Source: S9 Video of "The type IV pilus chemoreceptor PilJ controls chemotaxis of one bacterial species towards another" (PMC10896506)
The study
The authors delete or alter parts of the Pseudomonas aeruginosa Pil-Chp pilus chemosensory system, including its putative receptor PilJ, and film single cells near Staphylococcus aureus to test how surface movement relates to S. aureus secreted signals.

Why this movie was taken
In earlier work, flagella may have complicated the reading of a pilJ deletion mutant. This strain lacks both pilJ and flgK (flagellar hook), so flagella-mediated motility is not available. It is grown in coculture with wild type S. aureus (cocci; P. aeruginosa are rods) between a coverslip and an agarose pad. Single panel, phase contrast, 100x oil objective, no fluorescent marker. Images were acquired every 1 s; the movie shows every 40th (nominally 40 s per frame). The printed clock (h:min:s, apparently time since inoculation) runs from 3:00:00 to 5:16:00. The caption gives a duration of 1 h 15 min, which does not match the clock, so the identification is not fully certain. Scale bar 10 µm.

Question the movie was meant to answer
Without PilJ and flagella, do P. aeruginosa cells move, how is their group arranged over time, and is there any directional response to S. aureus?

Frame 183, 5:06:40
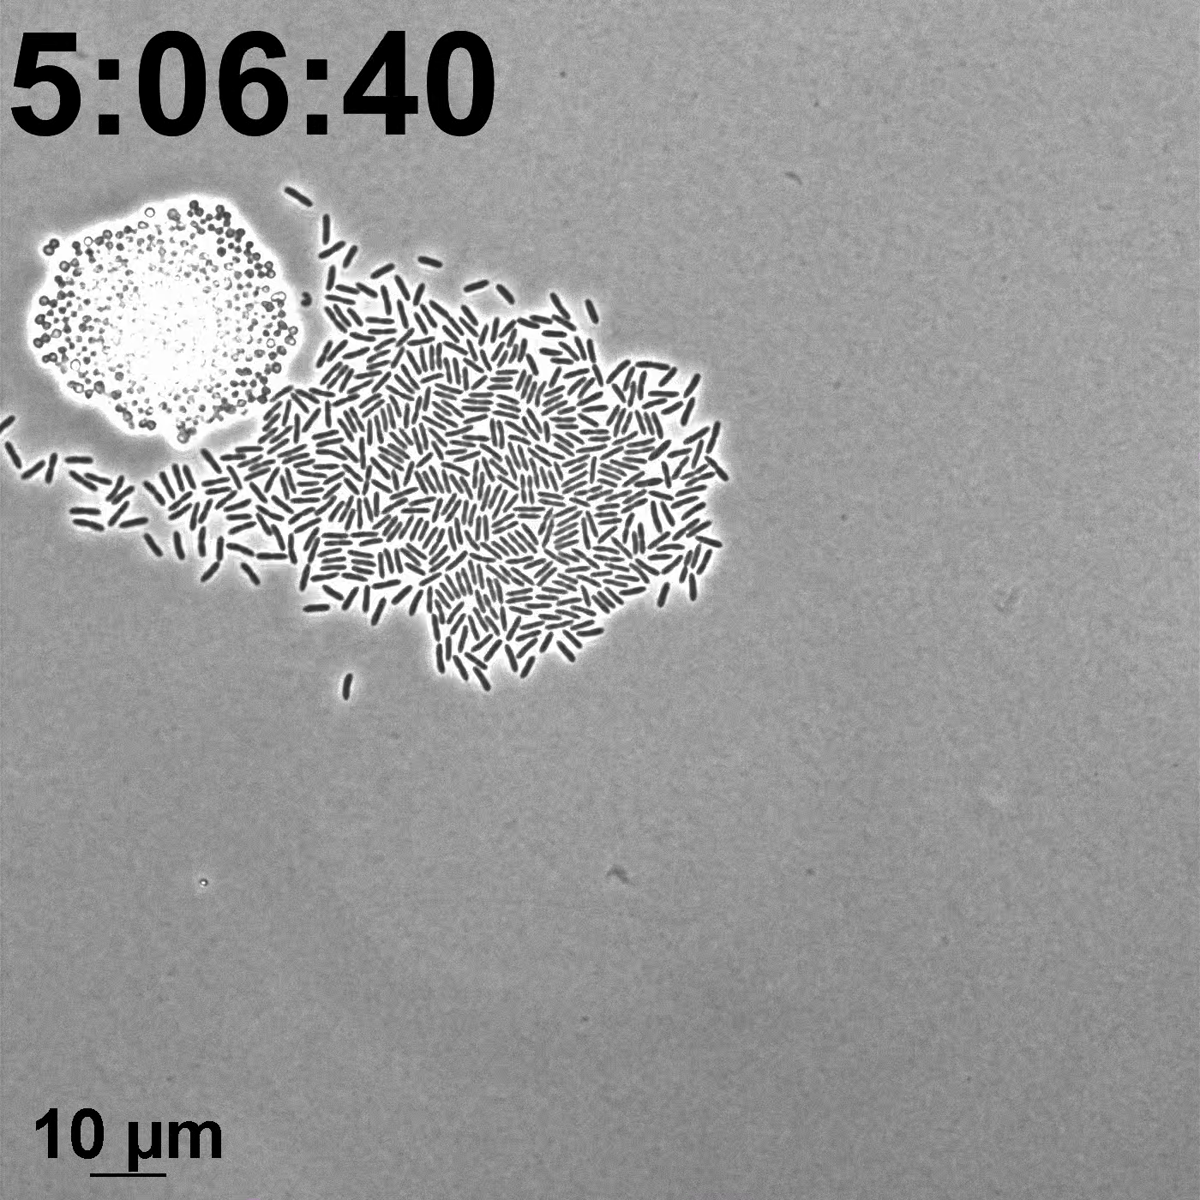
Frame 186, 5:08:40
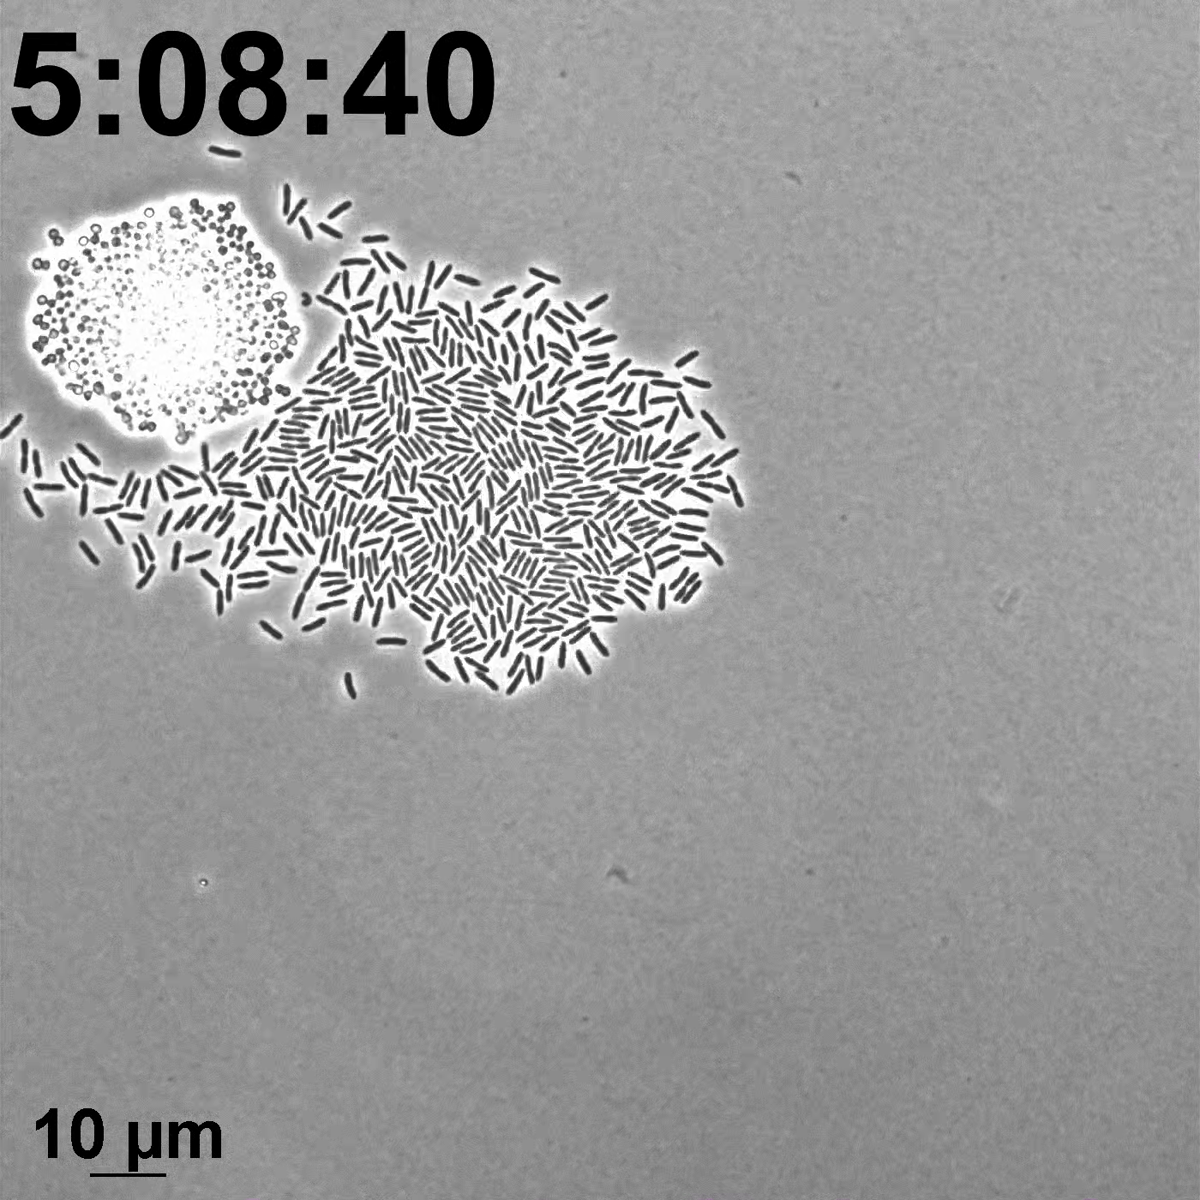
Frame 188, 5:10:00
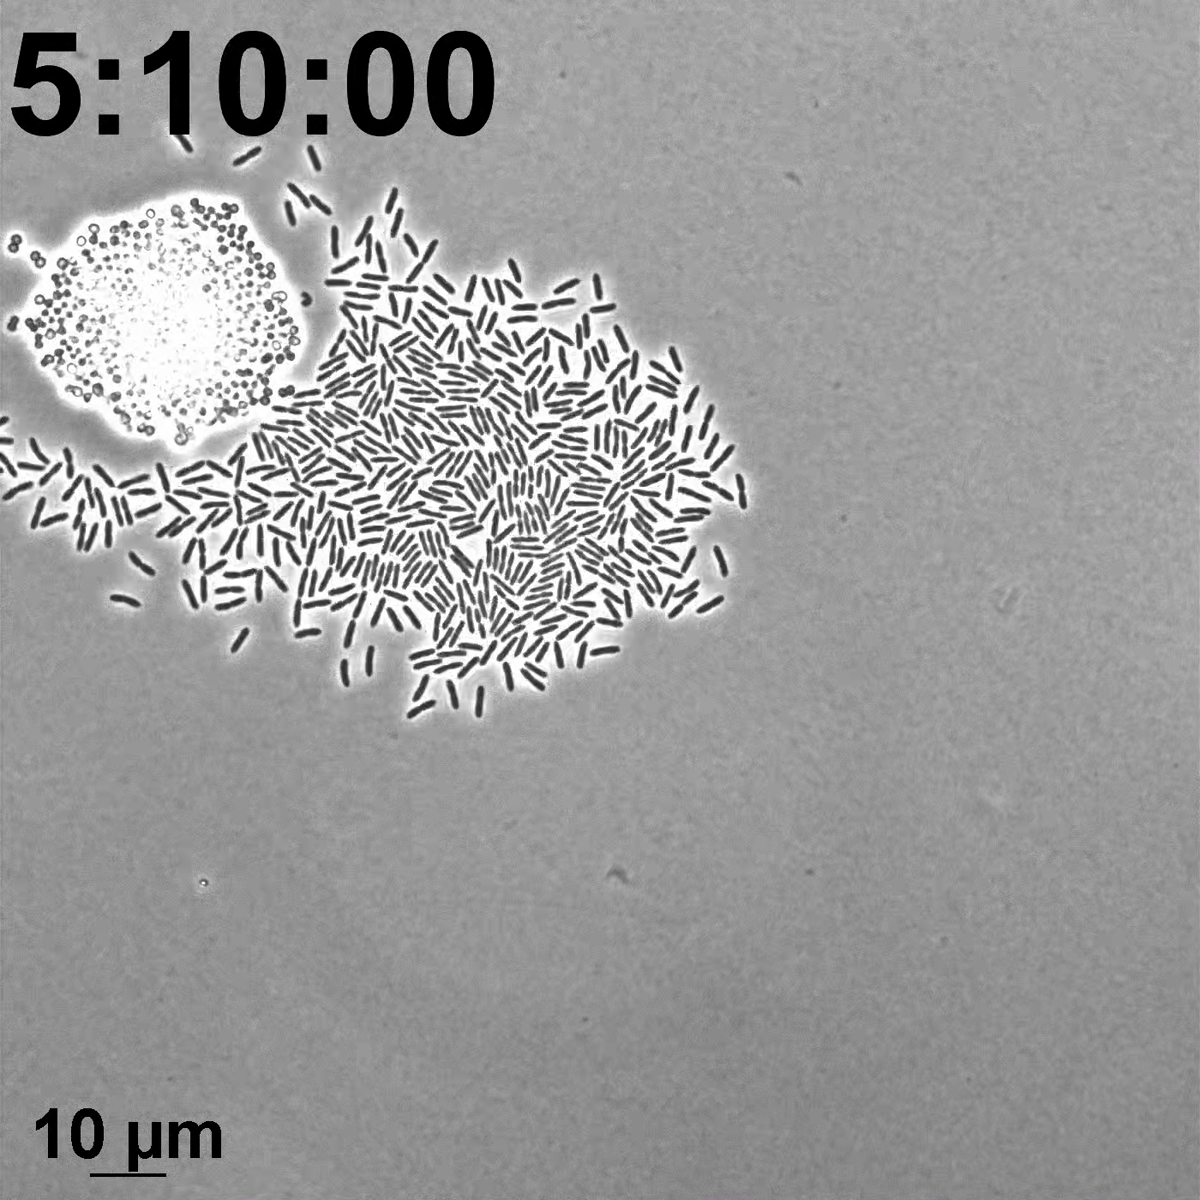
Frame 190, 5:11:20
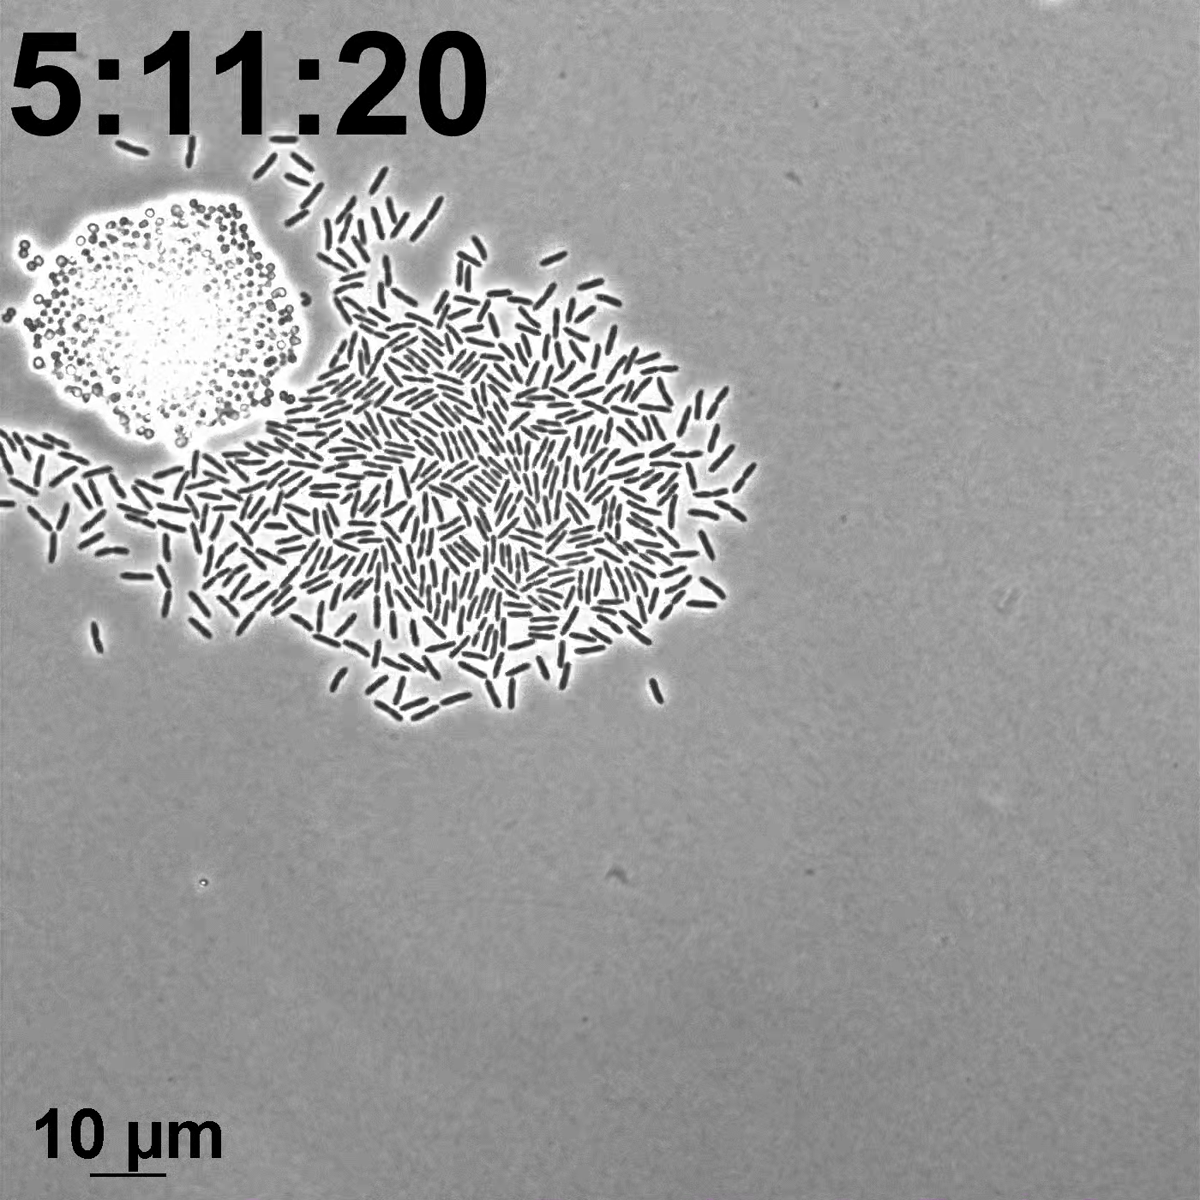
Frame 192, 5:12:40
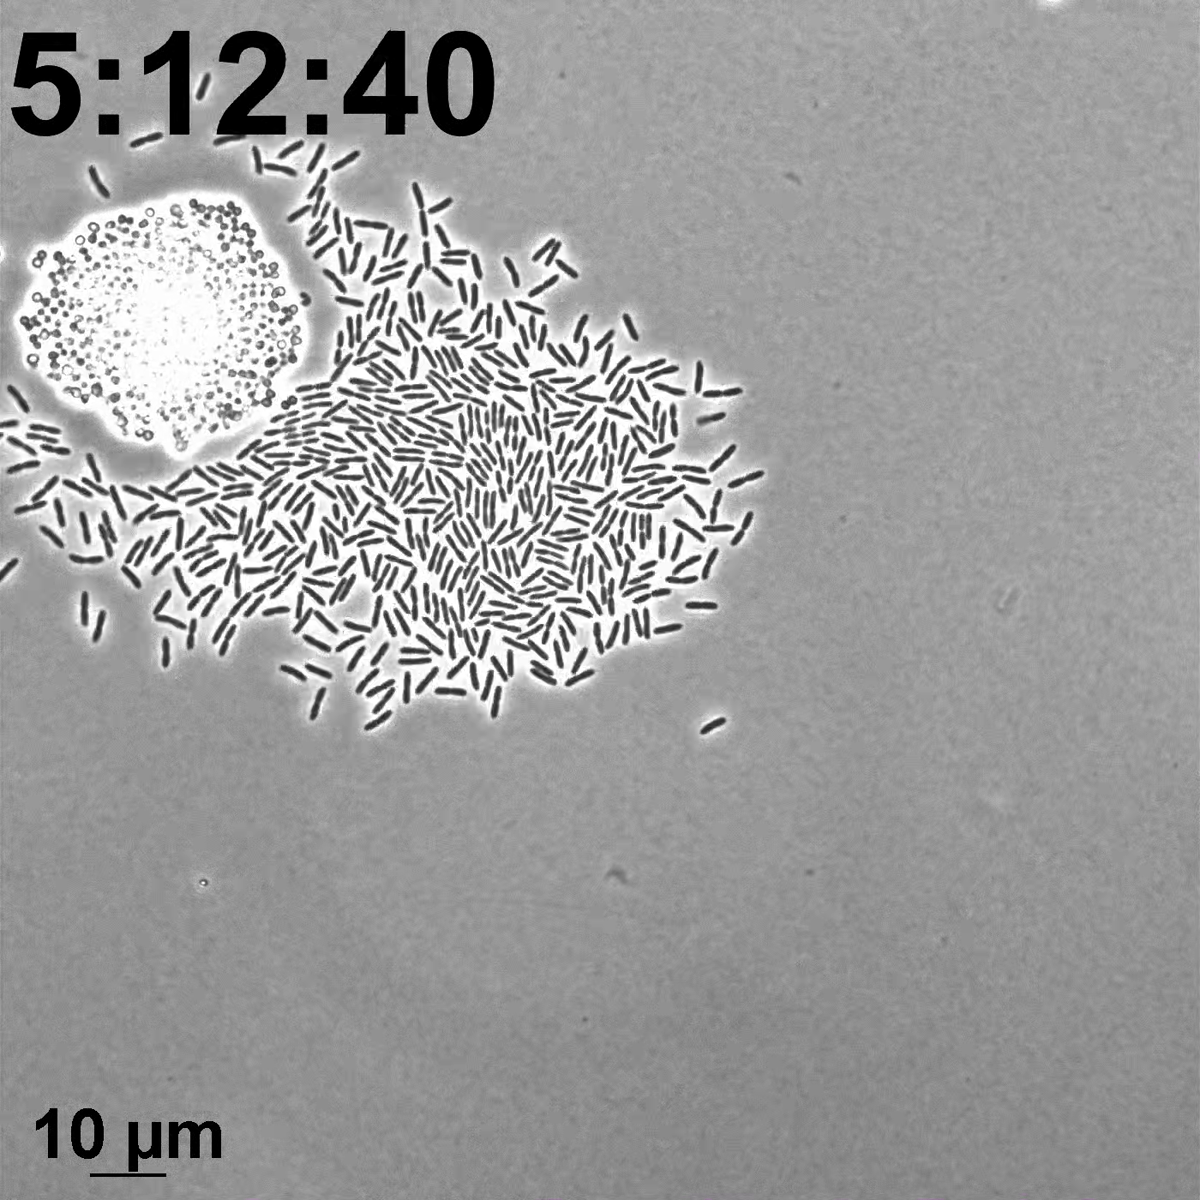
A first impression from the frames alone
Rods touch the cocci first, then a nearly rod-free strip opens and persists around the cluster. Seen: at about 5:00 to 5:04 rods lie against the cluster. From about 5:06 a strip several micrometres wide appears, and by 5:16 it follows much of the perimeter, except for a contact zone on the side facing the group. Rods stream past it and do not enter the cluster. Stray cocci sit inside the strip without being moved. Inference: this is exclusion after arrival, unlike invasion. It could come from a meniscus or deeper liquid under lifted pad, secreted matrix or surfactant, a short-range inhibitor, or failure to pull in without working pili. The cluster's phase halo can hide its margin, but would not by itself move rods outward.

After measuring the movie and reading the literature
Motor-less rods stop short of coccus cluster
In one film, bacteria lacking the pilus receptor PilJ and flagella spread around a Staphylococcus cluster but left most of its edge several micrometres clear; whether missing pilus force is the reason was not tested.

The tests that would settle the cause could not be run: there is one movie of this strain, no pilA flgK movie in the set, no film-height, matrix or bead control, and no calls are left. What follows is one cluster in one movie.

Rods lacking PilJ and the flagellar hook reach the S. aureus cluster at about 4:57-5:00, loosen, and spread round it. Most of the margin they pass stays clear. The coccus-to-rod gap is about 7-8 um, 2-3 um of it halo. At the last frame 0 of 22 sectors with rods nearby had a rod within 1.5 um of the cocci outline; over 14 sampled frames it was 15 of 233. The strip is not halo alone.

The reader's order of events does not hold. The gap is present when rods first pass (frames 172-177). Median distance rises from 3.2-3.8 to 4.3-5.3 um, dips to 3.5, and ends at 5.3. Rods did occupy part of the final strip area and left, but that area was chosen empty at the end, so some clearing is possible and unmeasured. Contact on the facing side is seen by eye and was not confirmed by the sector count.

In 4 of 5 other cocultures, rods lie on or in the margin by eye. The measured contrast is weaker: 7 of 23 last-frame sectors within 1.5 um, with S18 at 0 of 3, and gaps of 2.5-4.9 um appear at times in S2, S10 and S12. Strain, rod number, timing and cluster size all differ. So the comparison suggests, but does not show, that pili matter here.

Earlier work makes the ordinary reading likely. The paper calls this strain nonmotile and unable to stay clustered. Cells without pili and flagella lose their raft without S. aureus, and end-on movement into the colony was seen only in strains with pili. Pilus-less cells do not invade and grow around the colony. Loosening here is similar on both sides of the group, which gives no sign of direction.

What is left as new is small: a few-micrometre strip that stays nearly empty beside crowded loose rods, where the nearest paper describes growth against the colony. Pad or film shape, or S. aureus material, might cause it; the grey shade is no evidence. Replicates of pilJ flgK and pilA flgK, with a film dye, a matrix stain and inert beads of equal height, would decide.

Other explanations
Second-factor candidates, none tested: (a) film or pad geometry near the thick cluster, about 40%; for: loose, passive rods, saturated cluster centre; against: rods of other strains lie there, height not measured. (b) S. aureus matrix or surfactant, about 25%; for: doublets stay in the strip by eye; against: apparent contact on one side; no stain. (c) short-range inhibitor or repulsion, about 5%; against: strain reported nonmotile. Remainder unknown.
Rivals to the whole account: (d) phase halo alone, under 5%: halo is 2-3 um; the dark fringe also occurs in S2 and S12, so the grey shade is no evidence, but it cannot remove rods. (e) chance of one field, or a transient before filling, about 30%: one cluster, strip followed about 16 min, and short-lived gaps occur in other movies.

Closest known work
Nearest opened: PMC11389416 (passages): without pili (pilA) P. aeruginosa does not invade S. aureus colonies, grows around or against them, and stays segregated in pre-formed biofilms. Same: no entry without pili, same pad assay. Differs: it says pilA grows against the colony; that strain keeps flagella; no rod-free strip in the passages read. 
PMC6910820 (opened): pilA flgK cannot remain in a raft with or without S. aureus; back-and-forth end-on movement into the colony only in WT and flgK. Differs: pilA not pilJ; no strip in passages read; reported pilJ alone behaving like WT. 
PMC8426923 and PMC4208374: not opened, leads only.
Left as new: the measured few-micrometre clear strip in one pilJ flgK movie.

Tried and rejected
Early rod/coccus classifiers missed dense rods or took doublets for rods; a check version used after overlay check, still missing some dense rods. Near/far ratio dropped as its rods were under-counted; it gave 0-0.32 here against 0.59 (S2), 0.35 (S10), 0.67 (S12), 0 (S18) at the last frame. S18 automatic gap (7.4 um, 0 of 3 sectors) goes against contact there; the picture shows two rods on the cluster, outside the qualifying sectors. Temporal fluctuation boxes included strip edges; not used. Grey strip as visible deep liquid rejected. Whether loosening starts on the cluster side could not be measured before about frame 174 (rods unresolved).

